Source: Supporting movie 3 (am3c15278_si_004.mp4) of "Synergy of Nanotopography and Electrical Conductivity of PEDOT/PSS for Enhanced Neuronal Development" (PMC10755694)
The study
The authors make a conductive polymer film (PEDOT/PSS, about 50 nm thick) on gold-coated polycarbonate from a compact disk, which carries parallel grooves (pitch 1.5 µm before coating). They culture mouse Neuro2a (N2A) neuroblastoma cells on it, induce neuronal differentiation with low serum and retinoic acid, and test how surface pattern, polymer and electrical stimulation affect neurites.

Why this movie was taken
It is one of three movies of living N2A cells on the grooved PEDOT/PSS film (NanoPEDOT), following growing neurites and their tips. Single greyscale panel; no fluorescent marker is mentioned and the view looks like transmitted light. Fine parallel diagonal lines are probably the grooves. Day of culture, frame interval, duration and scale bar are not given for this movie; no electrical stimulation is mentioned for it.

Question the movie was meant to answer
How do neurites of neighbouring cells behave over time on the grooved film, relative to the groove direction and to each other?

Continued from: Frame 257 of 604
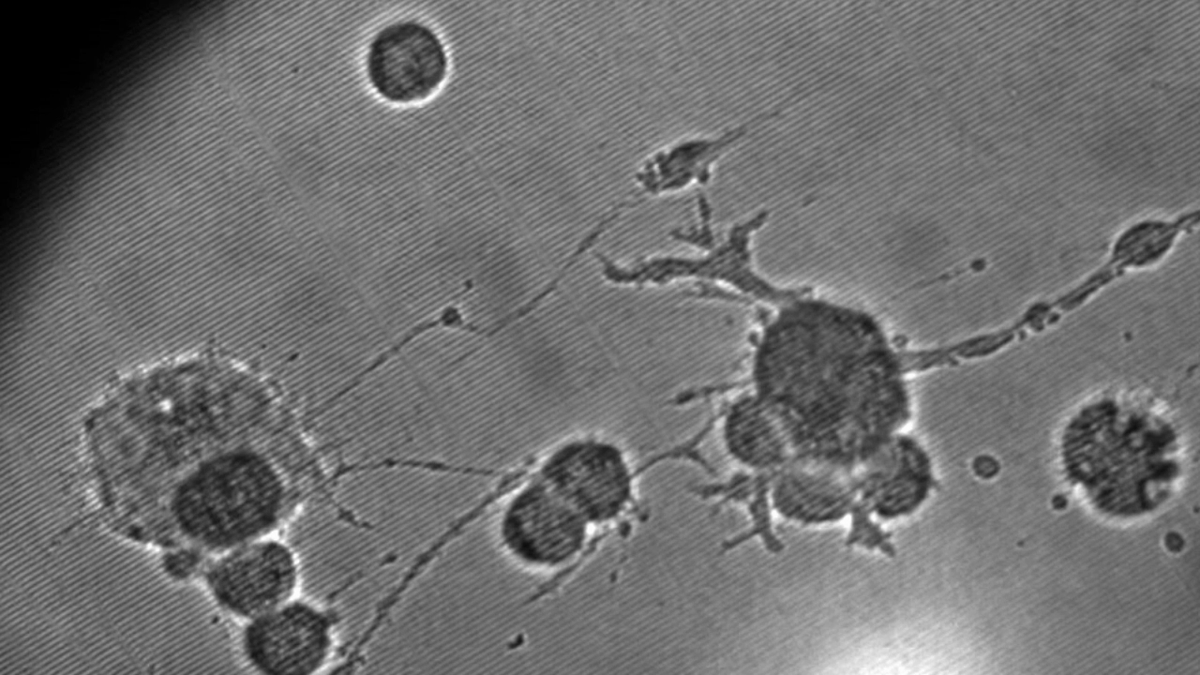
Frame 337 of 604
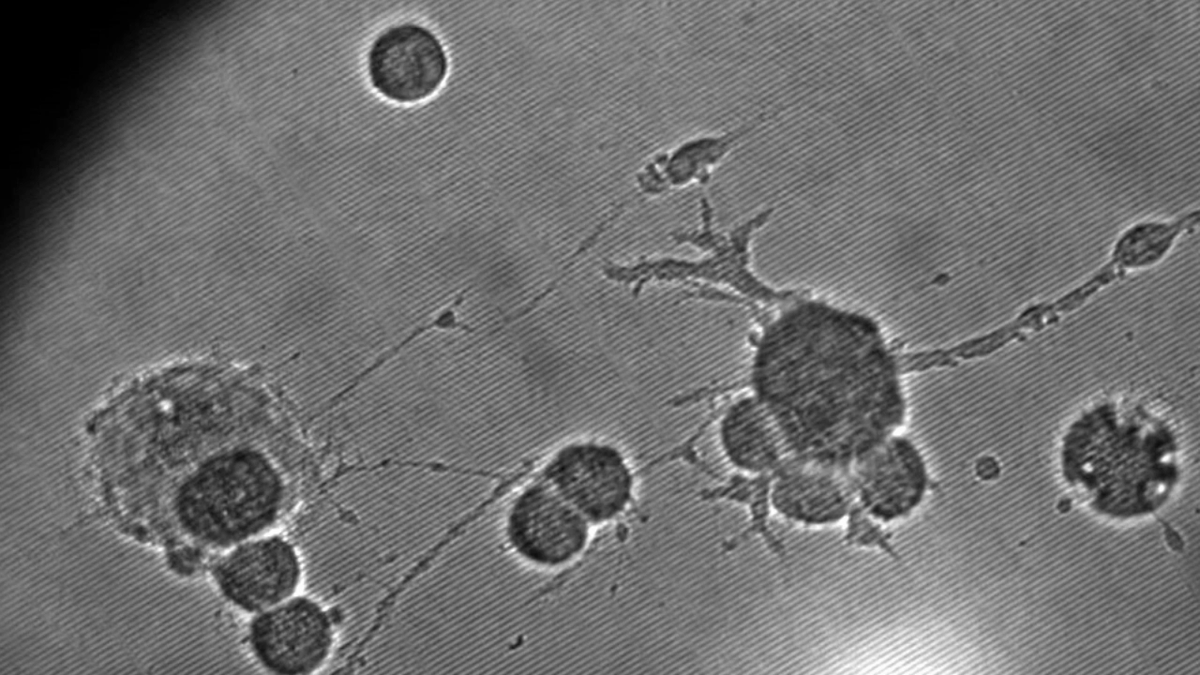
The network keeps its links and most routes while one fine process withdraws. A bead beyond the central cell, still at first, then slides about 9 µm toward it (taking the groove spacing as 1.5 µm). It moves along the line of a faint thread seen earlier, within about 20° of the grooves, and leaves a beaded thread on its far side. It is probably the tip of a thin process retracting as actin disassembles or adhesions release: N2A neurites made to contract leave similar retraction-fibre remnants (PMC4179426). A particle sliding along a fixed thread remains possible. Groove alignment alone would not then have stabilised this process.

By contrast, the left cell's tip remains joined to the upper neurite, supporting a lasting contact. Its knob now looks more triangular, with a filament ahead, so it may be re-spreading and probing while anchored. The central cell's side branch puts out a short spike on its lower side. The spindle cell still tapers, but the end facing the gap shows rounded lobes late on, perhaps cortical blebs; a simultaneous focus shift may exaggerate them.

The vacuolated cell develops refractile spots, and a nearby droplet now appears tethered to it, more consistent with blebbing and stress than with neurite formation.

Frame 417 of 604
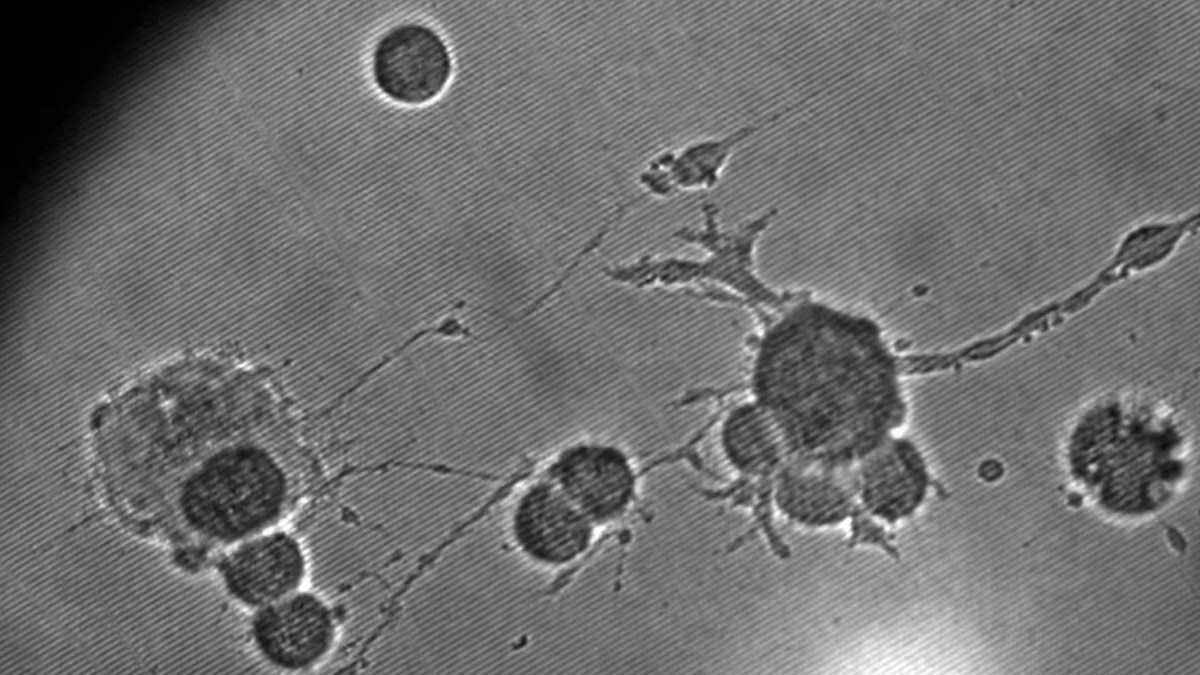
A fine process beyond the central cell keeps withdrawing. Its bead slides another 6 µm or so toward the central cell, steadily at first and then slowing almost to a stop, with a faint thread both ahead of it and behind. The slowdown suggests an adhesion has caught it or the pull has eased.

A contact elsewhere loosens. The central cell's upward branch had pointed closely at the spindle cell's soma, but the gap between them widens and the branch tip turns blunt, as expected when a contact lets go and its filopodium is drawn in.

The left cell's growth cone lies flatter, its shaft bending near the tip toward the upper neurite. Its short filament stays, ending in a bead just off the knob, and a second fine arc can at times be followed from near that bead to the neurite's end. The link may therefore be two strands forming a loop, which would explain why either one can fade without the tips parting.

The thick neurite's varicosity stretches along the shaft and largely merges into it, so it was probably a transient packet of cytoplasm or cargo. The pair eases toward the central cluster, and the process to the left cell is now seen to end on the long neurite beside the pair, not clearly on a soma.

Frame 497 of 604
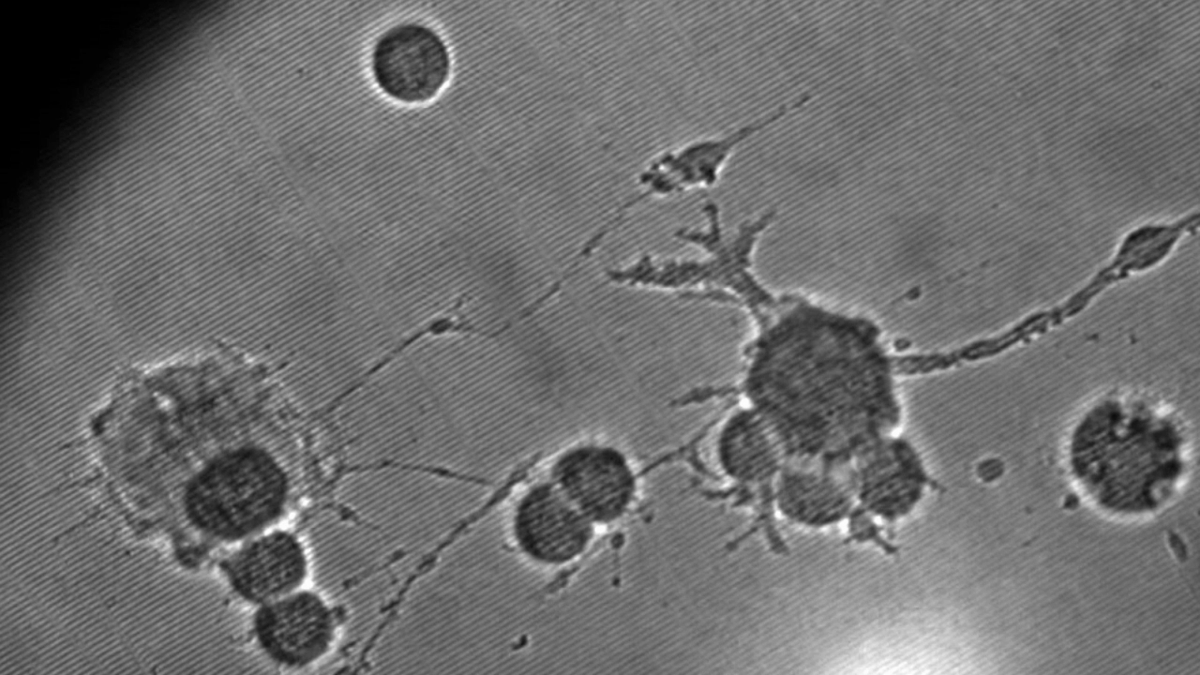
The network is keeping its links while tips and cell bodies make small adjustments. The left cell's growth cone eases back toward its soma by about 2 µm, yet the short link to the upper neurite looks continuous and its far end stays put. A tip drawn back by its own shaft while held by a neighbour would behave this way, so a lasting contact is more plausible. A refocus partway through makes the exact length of the link and of the filament standing on the knob uncertain.

In the central cluster, the small cell facing the pair shifts about 1 to 2 µm away from the base of the short process above it. This probably exposes the pair's strand, which now runs straight to the junction between that cell and the large central cell. The pair's bridge may therefore be anchored there as well as in the web. The pair also moves slightly closer, as tension in this bridge could produce.

The central cell's upward branch ends in a rounded knob well short of the spindle cell, so that contact remains open. The retracting bead only creeps toward the central cell, still trailing its beaded thread. The spindle cell's far process, groove-aligned, is clearer, but focus prevents calling it elongation.

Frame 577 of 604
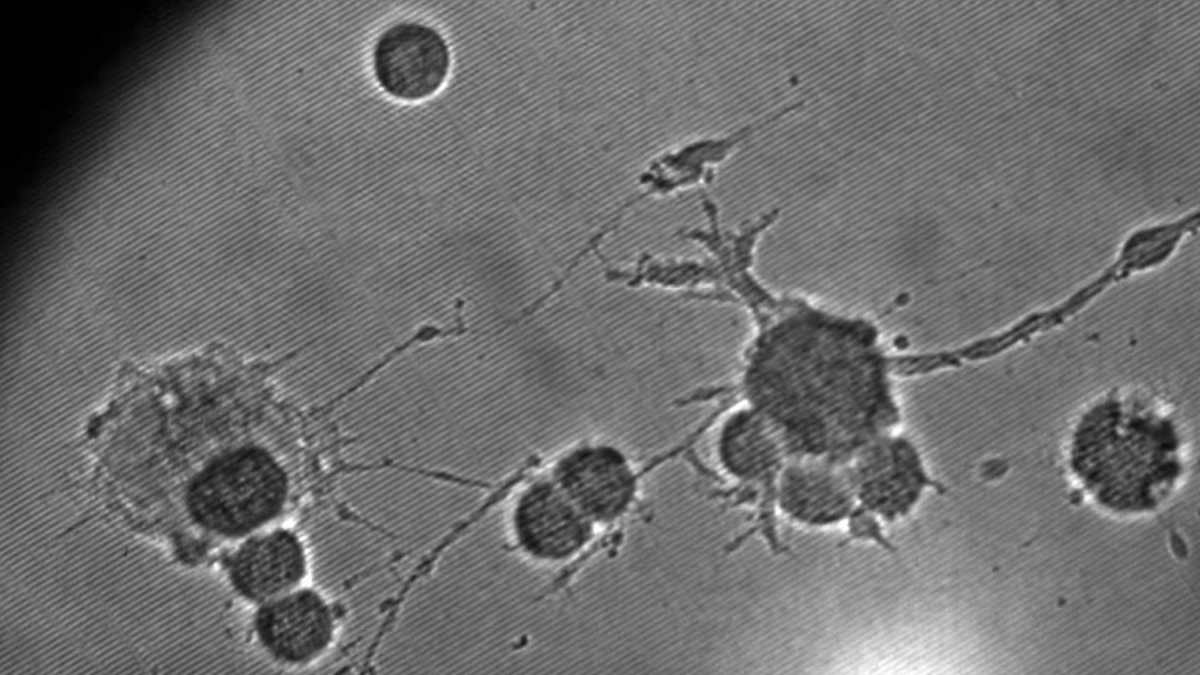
The central cell is making contact again with the spindle cell. Its upward branch, blunt and separate at first, sends a thin strand to the spindle cell's soma late in the interval and tapers along it, so the contact that loosened earlier is probably restored. The fine strand from its long side branch to the spindle cell's neurite also stands out, meeting it at a bead. That link has been followed on and off before, so it is a renewed or clearer contact and not a first catch. Both strands turn steeply across the grooves, as expected if a nearby cell, not the groove, sets where a filopodium ends.

The left cell's growth cone draws about 3.5 µm farther toward its soma, the fastest withdrawal so far, while its filament stays out at an angle. The far end of its link hardly moves, so the link lengthens and thins, and it fades at the end. It may be a strand drawn out between the retreating tip and a point still held on the neurite or the film.

The pair's bridges hold. The bead beyond the central cell takes another step of about 3 µm inward and then stops. The vacuolated cell's droplet stays tethered to it.

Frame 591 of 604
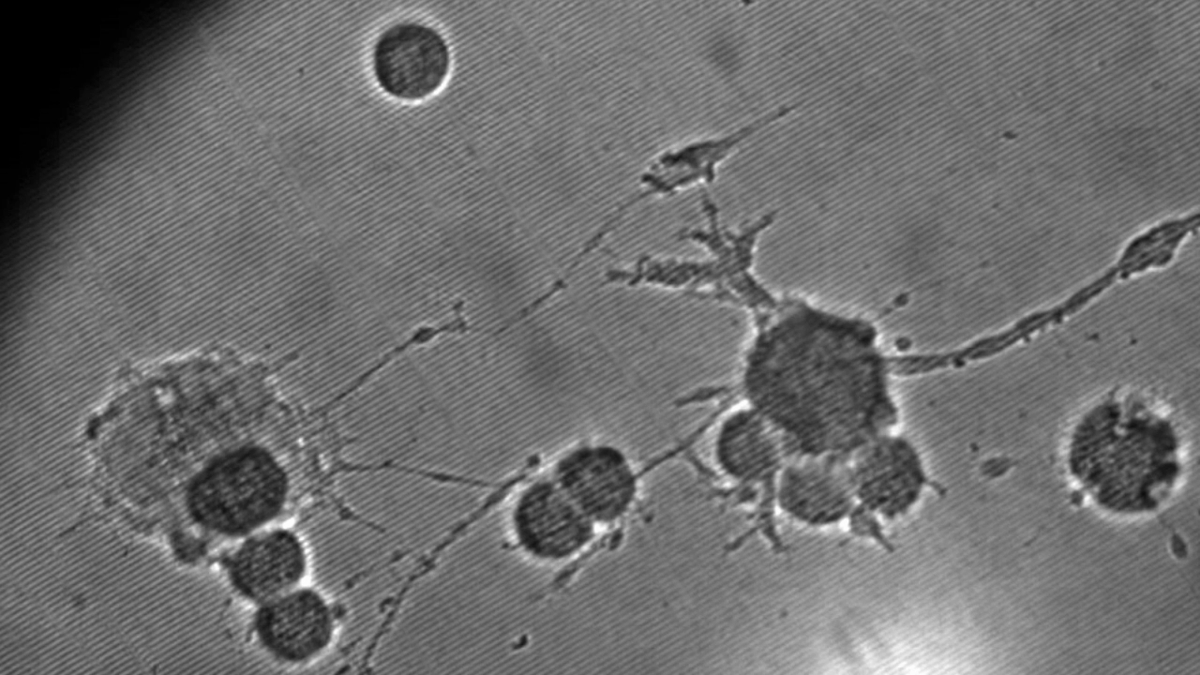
The network keeps its links while the left cell's growth cone continues to withdraw. It draws a further 1 µm or so toward its soma with its filament out, yet the link to the neurite can be followed again as a bent, nearly continuous line. This weakens the idea that the contact was breaking; its fading was probably partly focus.

On the spindle cell's neurite, a slight thickening between the side branch and the growth cone becomes a compact bead without changing place. A small varicosity forming at an anchored point or bend would look like this, whereas cargo in transit should have moved along the shaft. The thicker stretch where the central cell's side branch meets the neurite is still there, and the strand between them, though thinner, can be traced, so that contact probably holds.

The central cell's upward branch stays tapered toward the spindle cell's soma. The spindle cell's far process ends slightly nearer its soma in a small thickening, perhaps a tip gathering in. The pair's bridges and the central cell's thick neurite keep their routes.

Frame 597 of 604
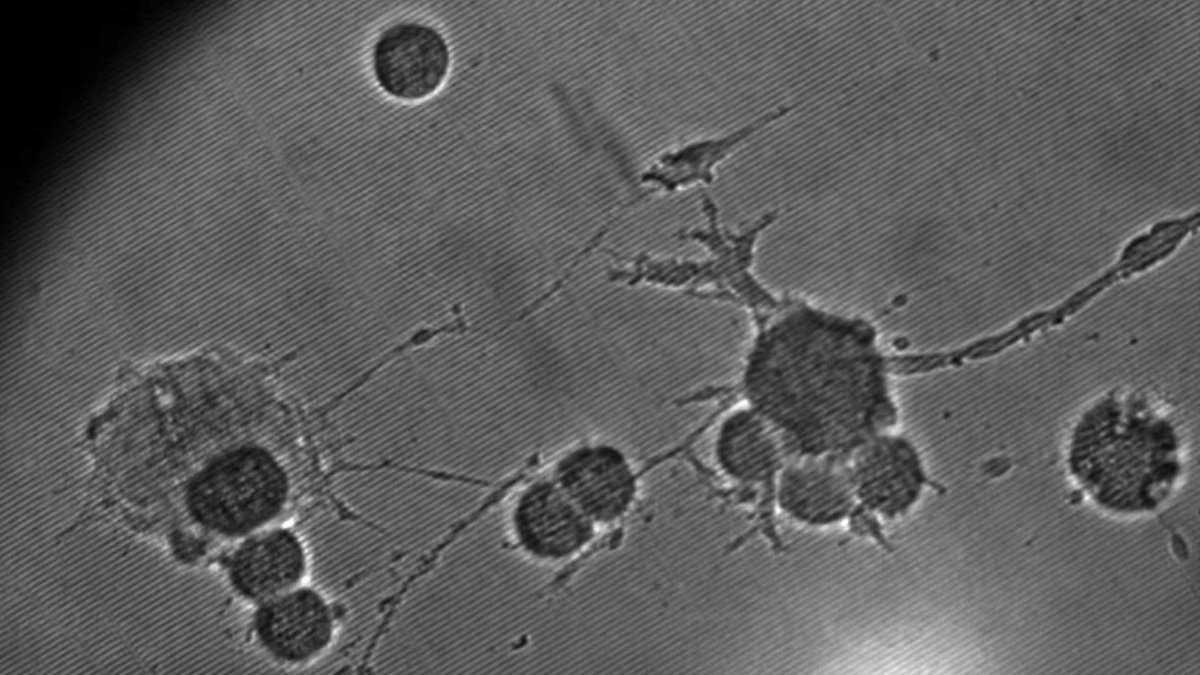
The network is holding its shape: cell bodies, the pair's bridges to both neighbours, and the central cell's branches and thick neurite keep their places, as expected of processes held by stable adhesions over a short interval. The left cell's growth cone stays drawn back with its filament out, and the link from it to the upper neurite can still be followed, which supports a lasting contact more than a breaking one.

The bead on the spindle cell's neurite becomes less distinct between the side branch and the growth cone, leaving a thinner, more even shaft. Its contents could have spread into the shaft, but focus changes slightly at the same moment, so even a short-lived varicosity is uncertain. The strand from the side branch to the neurite remains.

A blurred streak that appears abruptly beside the spindle cell's gap-facing end is probably out-of-focus material above the film or in the light path, not a new neurite crossing the grooves.

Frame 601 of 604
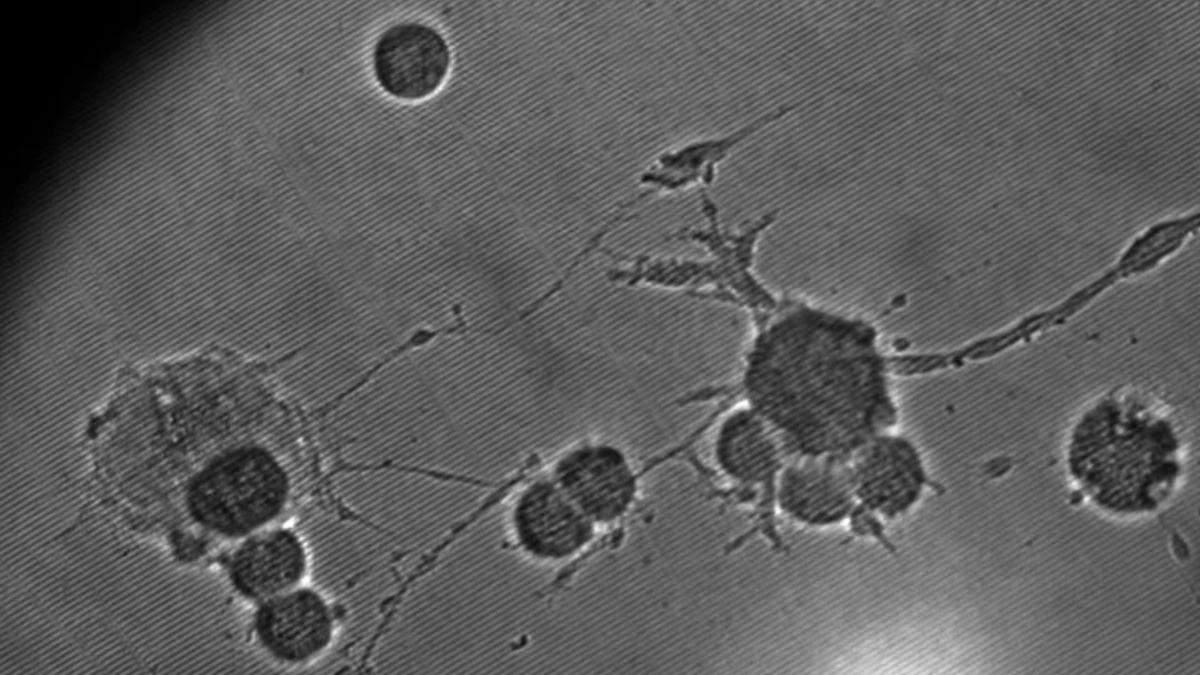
The network is holding its links over these last few frames, and the only likely local changes are at the spindle cell. Where the central cell's upward branch approaches it, a corner of the spindle cell's soma again stands out as a small lobe, set off from the cell body by a paler band. A lobe has come and gone at this corner before, so it is probably a recurring cortical bleb or ruffle beside the suspected contact, though slight refocusing could sharpen it. The branch itself barely moves, and a narrow gap remains hard to resolve. A short side spike also shows on this cell's neurite near the soma, perhaps a filopodium.

The streak beside this cell has vanished while the neurite beneath keeps its course, supporting out-of-focus material rather than a process.

The left cell's growth cone, its link to the upper neurite and the pair's bridges stay in place. By the end, the longer neurites still lie within about 20° of the grooves while several links between cells cut across them, so contact with neighbours seems to shape where tips end, and the grooves the general course.

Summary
Differentiating N2A cells send out microtubule-supported neurites whose actin-rich tips probe, adhere and pull. Here a sparse network was largely in place at frame 1 and was then remodelled with little net outgrowth. No frame interval is given, so rates are unknown; sizes assume the grooves are 1.5 µm apart.

The left spread cell's growth cone condensed from a spindle to a knob by frame 87 and stalled. It probed toward the spindle cell's neurite at frame 101 and looked linked to it by frame 257. It then drew back about 9 µm by frame 601, most of it after frame 417, while the link could usually be followed. The central cell's upward branch approached the spindle cell by frames 87–257, separated by frame 417 and reached it again by about frame 577. The pair kept fine bridges toward both neighbours and moved slightly toward the central cluster. The spindle cell rounded by frame 131 and re-elongated from frame 177. Beyond the central cell, a probable process tip retracted after frame 277, mostly by frame 417. Actomyosin contraction, adhesion turnover and filopodial actin assembly probably drove these changes, but none was labelled.

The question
The movie answers this partly. The longer neurites kept courses within about 20° of the grooves from first to last frame, as most PC12 neurites do on nanogratings (PMC3735603), although they curved and none extended steadily. The strand between the pair and the central cluster and the spindle cell's far process were nearly parallel to the grooves. Other links turned away: about 20° for the link from the left cell's tip, 30 to 40° for the process from beside the pair to the left cell, and 60 to 70° for the central cell's two strands to the spindle cell.

Grooves therefore seem to set the general course, while neighbours set where many tips end. Focus changes obscure when links formed, overlap does not prove adhesion, and without a flat film the groove effect cannot be measured.

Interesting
1. The left cell's growth cone drew back while the far end of its link stayed put, so the link roughly doubled in length, from about 9 to 18 µm (frames 257–601). It may be a strand drawn out between a contracting shaft and a held contact. Withdrawal is certain, adhesion moderately so. Cutting the link with a laser and watching for recoil, with membrane and N-cadherin labels, would test this.

2. The bead beyond the central cell moved inward within about 20° of the groove direction, slowed, and left a beaded thread on its far side by frame 337. It may be a tip leaving a retraction fibre, as N2A neurites do when they contract (PMC4179426), so groove alignment need not stabilise a process. Confidence is moderate because a particle remains possible. Membrane and actin labels, with myosin inhibition, could distinguish them.

3. The thick neurite's varicosity gathered by frame 257 and merged into the shaft by frame 417, while the larger swelling farther out lengthened by frame 601. Moving cytoplasm and a stretching bipolar cell could explain these, respectively. The shape changes are fairly certain, the causes speculative. Nuclear, mitochondrial and tubulin labels would help.

